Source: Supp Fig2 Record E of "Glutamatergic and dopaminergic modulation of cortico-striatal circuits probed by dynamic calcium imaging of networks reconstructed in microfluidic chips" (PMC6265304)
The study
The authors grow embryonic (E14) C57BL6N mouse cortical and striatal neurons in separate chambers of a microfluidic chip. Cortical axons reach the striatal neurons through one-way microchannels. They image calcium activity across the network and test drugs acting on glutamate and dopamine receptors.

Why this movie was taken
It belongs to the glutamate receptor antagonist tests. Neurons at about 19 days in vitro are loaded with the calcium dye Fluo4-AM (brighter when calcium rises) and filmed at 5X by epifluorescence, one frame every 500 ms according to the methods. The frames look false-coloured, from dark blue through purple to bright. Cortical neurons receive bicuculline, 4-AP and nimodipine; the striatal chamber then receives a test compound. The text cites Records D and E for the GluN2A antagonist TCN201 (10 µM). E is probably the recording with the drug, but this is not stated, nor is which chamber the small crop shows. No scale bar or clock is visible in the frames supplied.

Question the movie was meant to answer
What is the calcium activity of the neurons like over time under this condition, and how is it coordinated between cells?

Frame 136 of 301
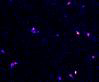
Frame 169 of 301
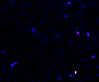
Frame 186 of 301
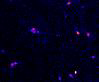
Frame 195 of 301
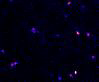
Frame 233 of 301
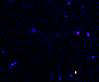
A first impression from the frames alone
A partial event between two full events recruits the slow-clearing cells and spares the fast-clearing ones. Seen: around frame 190, between the full events starting at 186 and 192, calcium rises again in only some scattered cells while the others keep falling or hold. The two clearly slow cells or groups (lower-left cluster, left cell of the pair) join. The two clearly fast cells (mid-left, right cell of the pair) do not. Inference: slow decay and low recruitment threshold may mark one cell class or stronger input, so a weak volley reaches those cells first and slow decay reflects extra spikes rather than slow calcium pumping. This could be a failed burst, or a reverberation leading into the full event two frames later. It is the only partial event found in 21 cycles, and it follows the longest silence.

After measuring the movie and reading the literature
Three striatal sites brighten between two bursts
Once in each of two recordings of the same striatal cells, before and after a drug, the same three of nine sites brightened or held steady between two closely spaced bursts while most others faded; slow calcium clearance alone does not predict which cells do this.

Striatal neurons in this recording almost always brighten together. The first reader noticed an exception near frame 190, when a few cells rose again between two full bursts. That rise is real. Three of eleven sites rise: the lower-left cluster, the left cell of the right-hand pair and the brightest cell's neighbour. For each of their ROIs it is the largest rise in the movie away from burst onsets, 5.6 to 8.6 standard deviations above the change expected at that stage. The right-edge cell, also named, is doubtful.

What drives it could not be tested. The cortical chamber is out of view, no graded stimulation was given, and spikes cannot be read from compressed false colour at two frames per second.

Record D shows the same cells before the drug. Searching it with the E pattern gave one standout match, frame 839 (0.89, next 0.66), still first when the lower-left cluster was removed. The same sites exceeded their expected change; one second later five of the other six cells rose and these did not. The match is imperfect. Only the lower-left cluster clearly rises there; the other two mainly hold, and in RGB sum the left cell of the pair is hardly distinct from its partner. Because the event was found by searching for it, it is not an independent sample.

The natural reading is a second burst recruited in two stages, but a separate failed burst remains possible. Several counts limit it. The pattern appears in 1 of 3 close burst pairs in E and 1 of 8 in D. Two of three 26-frame silences were followed by it. Other partial rises in D involve different cells, and the early sites do not lead ordinary bursts. A permanently early subgroup is therefore not established.

The link to slow clearance is weaker still. Three of five slow sites join and none of six faster ones do, but the correlation (0.64, p 0.026) is not significant when the cluster counts once, and some colour readouts lose or reverse it. Records B, F and H show no relation.

The source paper reports frequency and synchrony, not recruitment order. In cortical cultures, aborted bursts confined to the same subpopulation are already described, as are closely spaced bursts after long silences. What remains is a modest striatal example: two events in one field, useful as a lead rather than a finding about cell classes.

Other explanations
1. Codec or false-colour artefact, about 5%. For: strong compression; readouts vary in size. Against: three sites in separate blocks, none frozen, sum and luma agree, pattern in D.
2. Slow decay marks one low-threshold class (first reader), about 12%. For: luma rho 0.64, p 0.026 (12 ROIs); 0.69, p 0.013 with larger ROIs; RGB sum 0.73, p 0.007 with smaller ones; 0 of 6 faster ROIs join. Against: cluster counted once 0.55, p 0.08; RGB sum 0.57, p 0.051 at the standard ROI and 0.47 at the larger; LUT 0.14-0.34; red 0.29-0.44, none significant; blue -0.59, p 0.04. Only 3 of 5 slow sites join, in E and again in D. B: rho -0.02 over 22 cells; F 0.15; H -0.15.
3. Slow decay reflects extra spikes, not slow clearance: cannot be tested at 0.5 s without voltage or linear intensity.
4. Separate aborted burst followed by a full one, about 35%. For: joiners do rise again at 192 (0.21-0.48). Against: less than the fast cells, and not at D 841; raised baselines or compression could explain both.
5. TCN201 effect, under 5%: pattern is in D, before drug.
6. Fast cells refractory at 190, about 15%: they fire 1 s later, so it would have to end by then.

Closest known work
Nearest: PMC4841573 (passages opened), rat cortical cultures: uniform networks show 'aborted bursts' where only a subset is active, 'always activated in the same sub-population of neurons' (its ref. 39, not opened); clusters show conditional propagation with delays of tens to hundreds of ms. Same: subset activation and staged recruitment. Differs: cortical, electrodes, shorter delays.
PMC3795681 (passages opened): under bicuculline, network spikes come about 1 s apart in series separated by long silences. Same: close pair after silence. Differs: almost every cell joins.
PMC4815764 (passages opened): ordered, state-dependent sub-populations inside bursts.
PMC6554329 (passages opened): stable burst initiation zones.
PMC7254676 (passages opened): striatal cultures, network bursts joined by about a quarter of active cells.
PMC3704913, PMC3704672: search results only.
Left as new: only the setting, one cortically driven striatal field seen twice, with about 1 s between stages.

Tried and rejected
- Frozen macroblocks: none; chance coincidence: shuffle rejects.
- Relation of joining to half-time over all partial rises by a loose detector: E rho 0.15, D 0.16, both null; many of these are slow risers still climbing after onset.
- Lead of the joining cells at ordinary onsets: not seen; pair left often lags.
- Separate co-fluctuation of joiners away from events: not seen without 190.
- First pass in D for slow-only rises missed 839, since it excludes frames near full events, and flagged 841 as fast-only; it gave 297 and 385 as slow-only in both readouts.
- D 21-23: joiners 0.99-1.49 of typical, fast 0.38-0.71, but right edge 1.65, left edge 1.15 and bottom 0.87 also join, so different membership.
- D frames 39-41 and around 499-501 are whole-field artefacts, excluded; the gaps of 42 and 38 frames there are not used as silences.
- Automatic cell finding kept only 6 cells in E and found no partial frame there; hand-placed ROIs were used.
- Previous against next gap: E rho -0.41, p 0.08; D -0.16, p 0.41.
- Not run, tool calls exhausted: test of Record C, full-rate D, deconvolution.

